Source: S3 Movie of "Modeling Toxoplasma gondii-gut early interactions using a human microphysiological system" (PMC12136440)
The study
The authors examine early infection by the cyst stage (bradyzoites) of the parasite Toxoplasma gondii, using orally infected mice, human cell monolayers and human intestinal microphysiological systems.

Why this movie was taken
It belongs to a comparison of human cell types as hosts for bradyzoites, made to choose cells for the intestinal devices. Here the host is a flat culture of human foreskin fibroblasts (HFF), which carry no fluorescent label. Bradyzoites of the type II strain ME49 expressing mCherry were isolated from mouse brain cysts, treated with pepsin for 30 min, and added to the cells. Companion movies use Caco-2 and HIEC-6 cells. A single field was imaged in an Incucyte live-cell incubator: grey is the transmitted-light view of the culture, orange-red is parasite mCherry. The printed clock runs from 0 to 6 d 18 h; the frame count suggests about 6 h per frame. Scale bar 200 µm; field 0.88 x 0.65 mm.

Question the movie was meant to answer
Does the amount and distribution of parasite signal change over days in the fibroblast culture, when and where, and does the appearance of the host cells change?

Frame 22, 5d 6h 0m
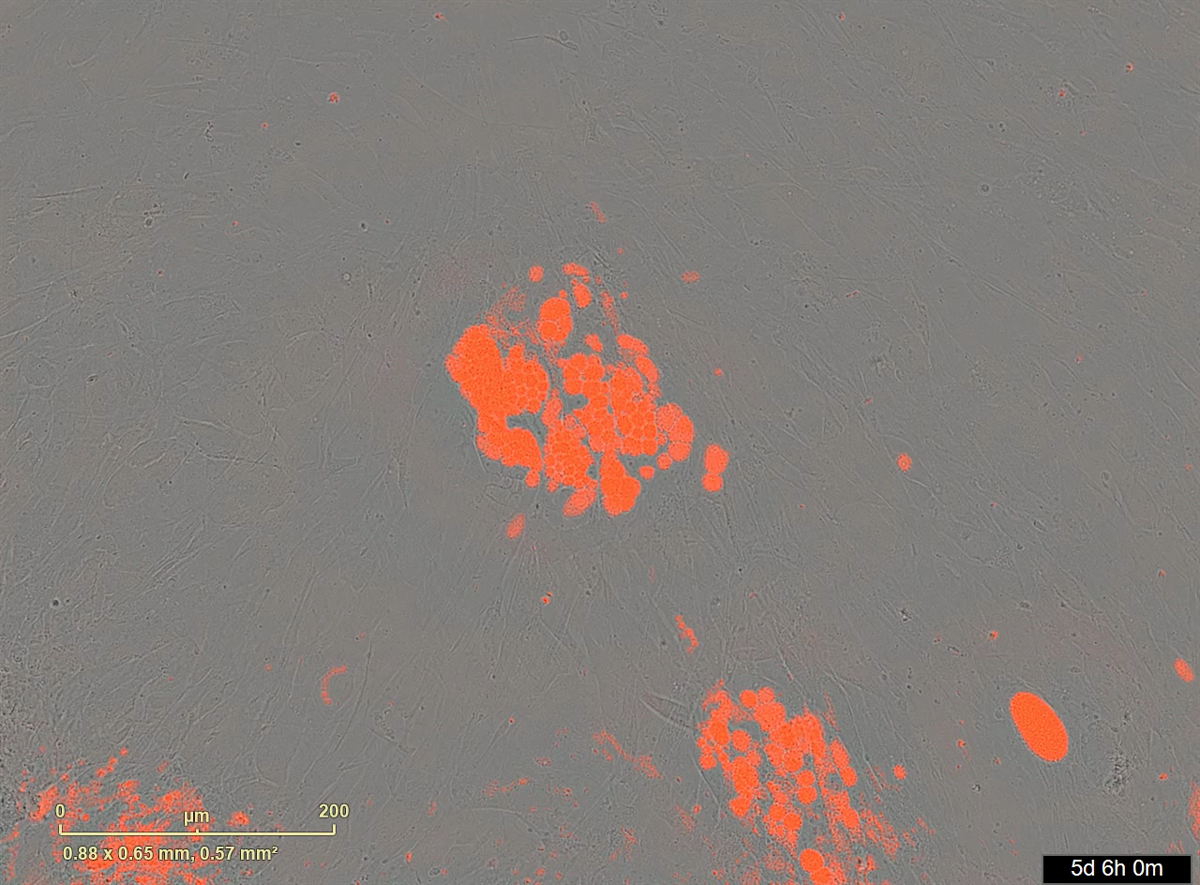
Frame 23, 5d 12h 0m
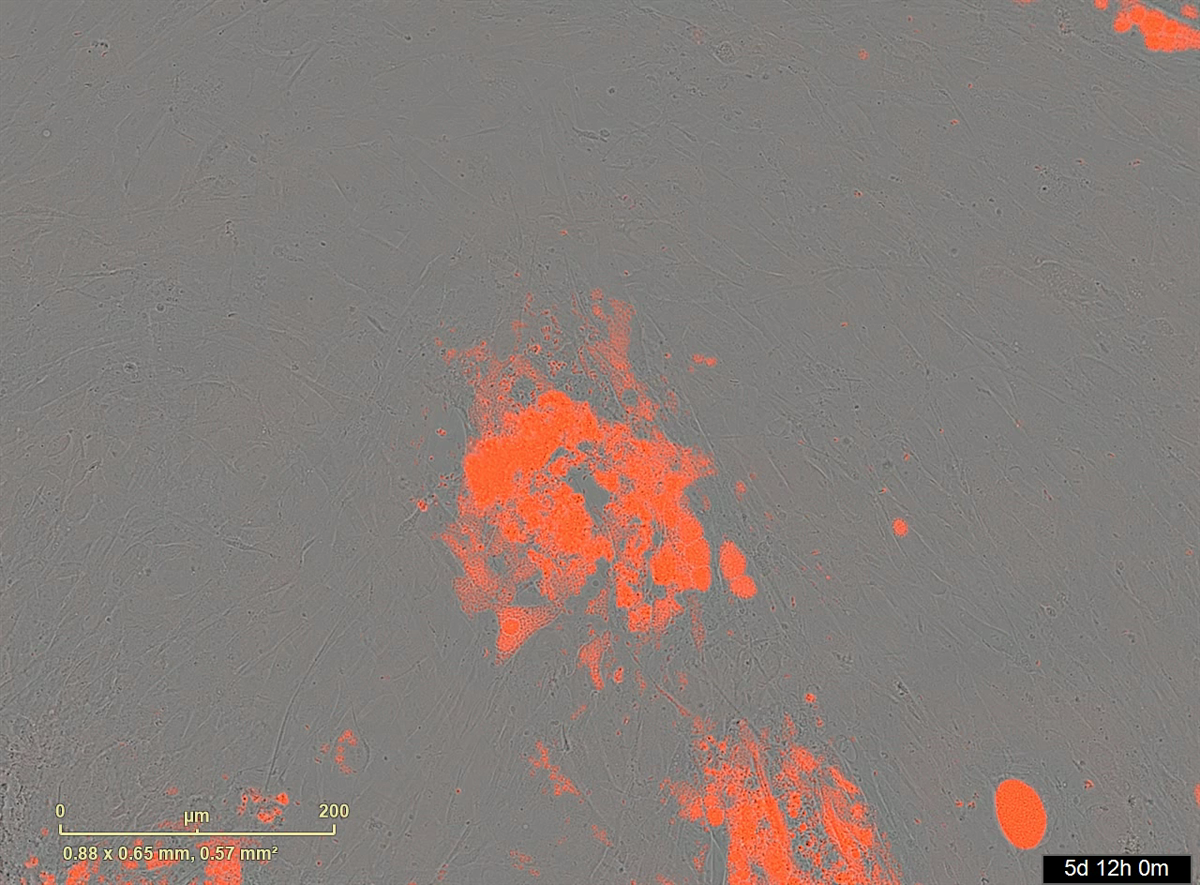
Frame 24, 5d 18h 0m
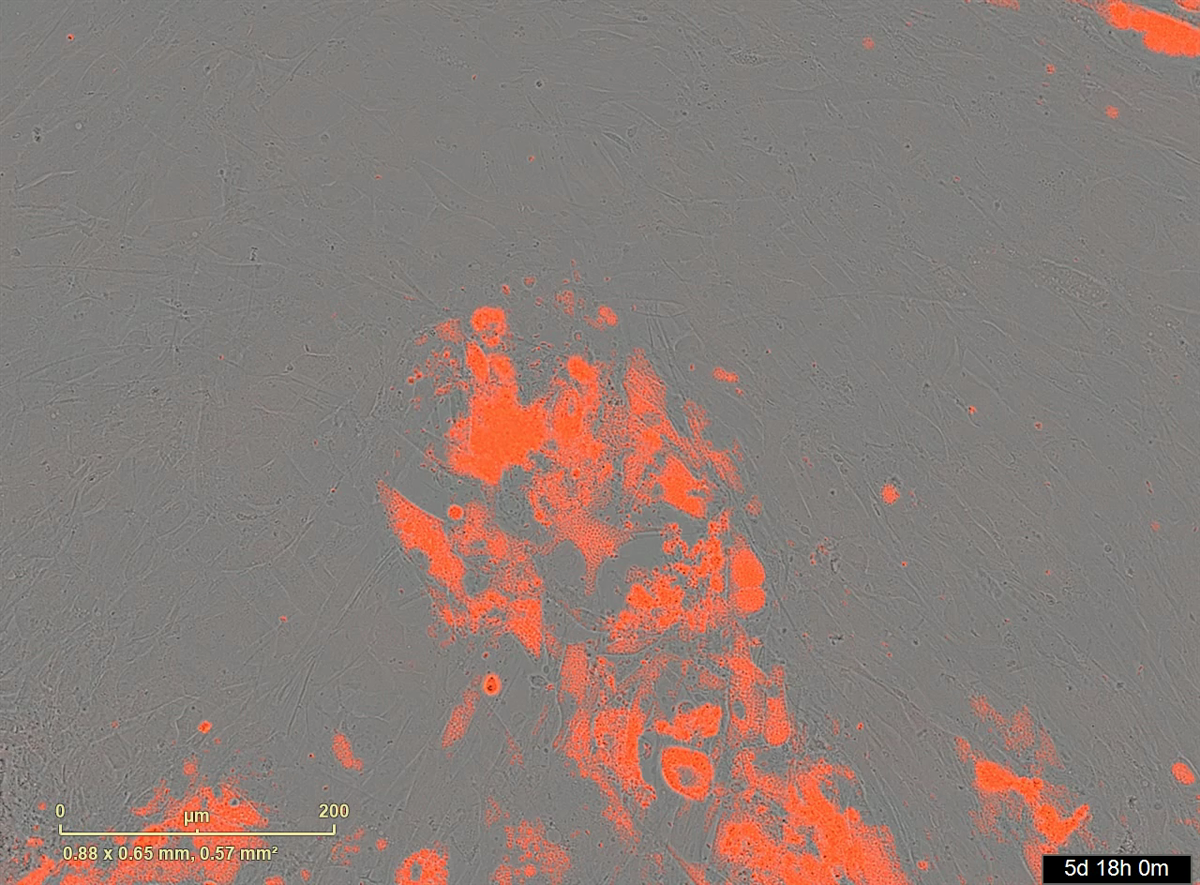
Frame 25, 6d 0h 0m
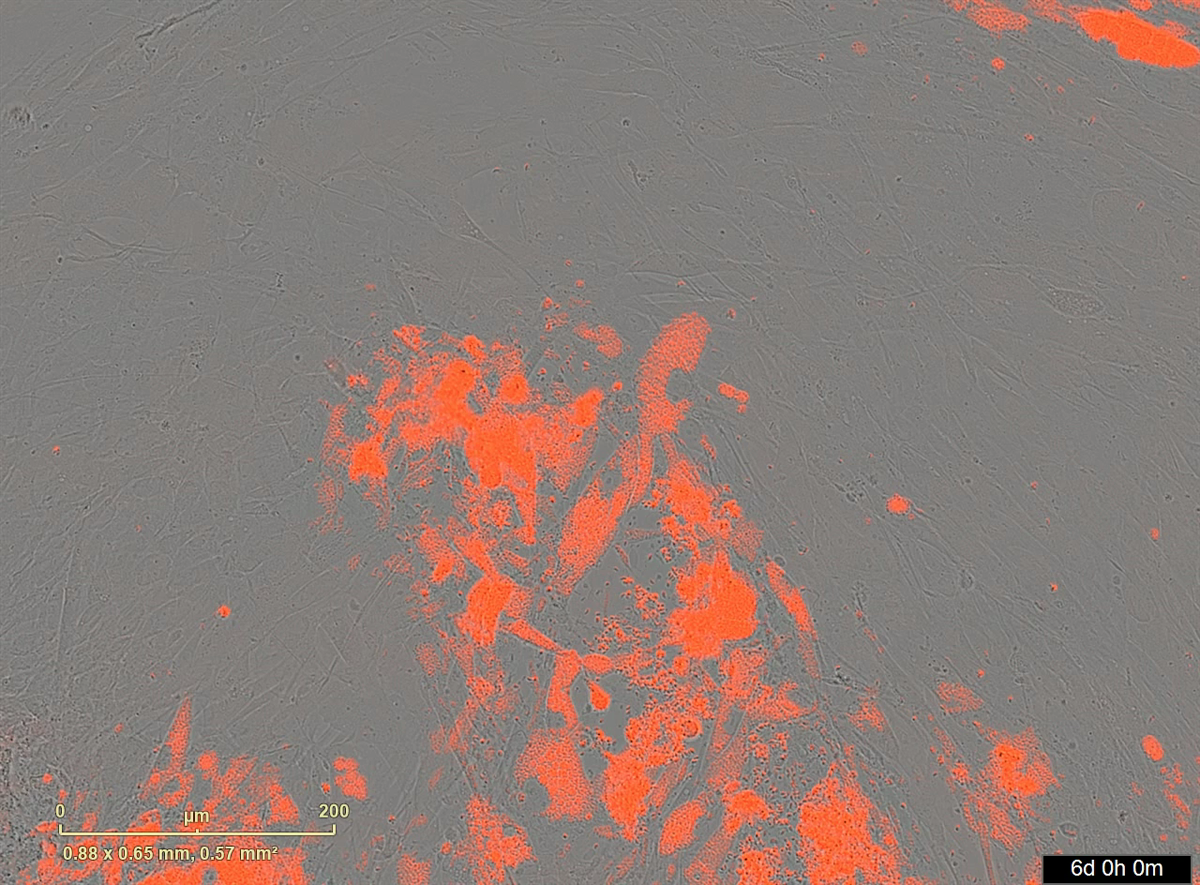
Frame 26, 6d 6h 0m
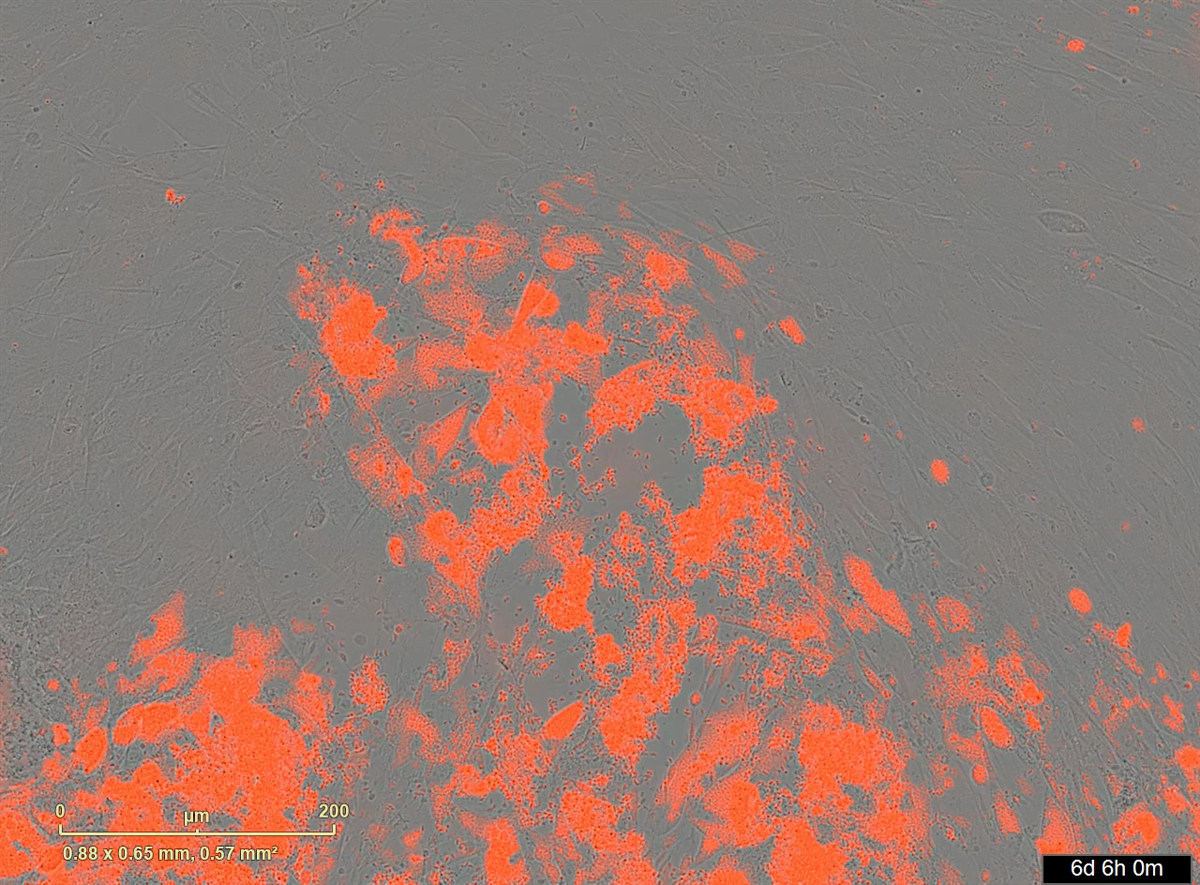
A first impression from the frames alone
Heavily co-invaded hosts lyse within about 12 to 18 h, far sooner than in the previous cycle. Seen: at the upper site, about 48 h separate the first release (3d 12h) from mass rupture of second-generation vacuoles (5d 12h). The cells that then fill with evenly distributed single-parasite-sized grains (5d 12h to 6d 0h) are mostly replaced by loose heaps by 6d 6h, and no obvious packed-vacuole stage is seen in them. Inference: at high numbers of parasites per cell, the host may fail after few or no divisions, or parasites may leave early because of signals from lysing neighbours or loss of host ions. The lesion would then switch from growth-limited to host-limited spread, which would speed plaque opening.

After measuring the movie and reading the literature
Crowded host cells may burst sooner, not shown
Human cells beside a Toxoplasma lesion fill with many parasites and one of them clearly vanishes within six hours, but no such cell could be followed from invasion to bursting, so a shorter life than in the previous two-day round is not shown.

The decisive test fails first: no grained fibroblast could be followed from invasion to bursting (0 cells). The proposed 12-18 h lifetime is thus not measured.

What is seen? At the upper site one parasite focus is whole at 3d 6h and released at 3d 12h. Its progeny form packed clusters of vacuoles, whole at 5d 6h and mostly ruptured at 5d 12h. That round took 42-54 h, as the first reader said. Neighbouring fibroblasts then fill with even grains, about 90 or more in the two clearest patches by a rough count.

Their fast loss is weakly supported. The field jumps about 80 px between 6d 0h and 6d 6h, and the tissue also moves. Of four grained cells I looked for across that interval, one is gone, leaving bare substrate and free parasites; one is probably kept; two are undecided. The largest heap and the gap beside it were already present at 6d 0h, and grained cells remain plentiful later. Small isolated specks rise from 68 to 316 between 5d 6h and 6d 18h, but some are small vacuoles, and dark-speck density does not rise steadily. Texture could not separate grained cells from heaps.

Does crowding shorten host life? Three lightly infected hosts in the same field last well: an oval vacuole about 36-48 h, a two-vacuole cell beyond the rupture around it, and an isolated vacuole for at least three frames. They are not matched controls. Against the idea, the two-day hosts had also received many parasites. In HIEC-6 cells, two of three crowded hosts lasted about 24 and 36 h with growth; the third may have been as short as 6-18 h. Caco-2 cannot test it. So co-invasion alone does not bring early lysis; a threshold at much higher load is untested. Signals from neighbours, mechanical peeling, earlier unseen invasion and mistaken identity all remain open. The movie has no reporter for host death, acid or ions.

The paper plots only total red area (Fig 3C, S10A) and, in the passages read, gives no host lifetime. Its curves jump between 6 and 6.25 d in both HFF and HIEC-6, which may reflect a plate-wide change. The nearest paper opened puts spontaneous egress after 44 h in one mutant and shows acid can trigger exit; it does not time lysis against load.

Verdict: earlier lysis of the crowded group is possible (0.4), mistaken identity about as likely, cause untested. Finer time steps and a membrane dye at known load would decide.

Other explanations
1. Mis-assigned identity: old heaps, field shift and rim retraction make grained cells seem lysed. FOR: shift of about 80 px at exactly frames 25-26; heap and gap already present; at least 1 of 4 cells kept and 2 undecided. AGAINST: 1 cell vanishes and specks rise. Probability as main account 0.45.
2. Early egress signalled by lysing neighbours. FOR: acid and potassium loss are known triggers. AGAINST: the two-vacuole cell and the small isolated vacuole stay whole beside lysing cells. No reporter. About 0.1.
3. Mechanical peeling as the hole opens. FOR: bare areas, and apparent outward displacement of 1 rim vacuole by about 70 px relative to the landmark, if it is the same vacuole. AGAINST: parasites lie free, not only in rounded cells. About 0.15 as a contributor.
4. Grained cells were invaded earlier than they appeared. FOR: faint grains around the clusters in frame 22. This would lengthen their true lifetime. About 0.15.
5. Display threshold artefact. AGAINST: free parasites and bare substrate are visible in the grey texture. About 0.05.
Rivals 3 and 4 can act together with the others; the values do not sum to 1.

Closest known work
Nearest opened: PMC4223073 (passages). Same: HFF; a late natural exit (failed spontaneous egress seen only after 44 h in a perforin-mutant line); low pH triggers egress, and it cites Moudy 2001 for host potassium loss. Differs: no timing against parasites per host and no wave through a lesion. Left as new: only a possible dependence of host lifetime on very high load, which this movie does not show.
PMC9113570 (passages; abstract): vacuole acidification with glycolytic products precedes egress; no multiplicity comparison in the passages read.
Abstract or opening only: PMC6532924 (egress signals), PMC4534117 and PMC5703069 (early egress from HFF after nitric oxide or TNF-alpha).
Six searches found no paper timing HFF lysis against parasites per host; a shallow search. That heavy inocula destroy monolayers faster is general laboratory knowledge, not tested here.

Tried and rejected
Drift by global phase correlation and block matching: inconsistent at frames 23-28. Landmark matching: worked for 25-26 and 26-27, failed for 24-25, so cells could not be chained from 23 to 26. Texture classifier for grained cells versus heaps: classes overlap. Dark-speck density: not steady and focus-sensitive. Grain spacing as a test of division: 3.7-5.9 um in all waves, uninformative. Earlier wording that bounds of 6-24 h hold for individual lost cells was dropped, because no cell was followed that far.

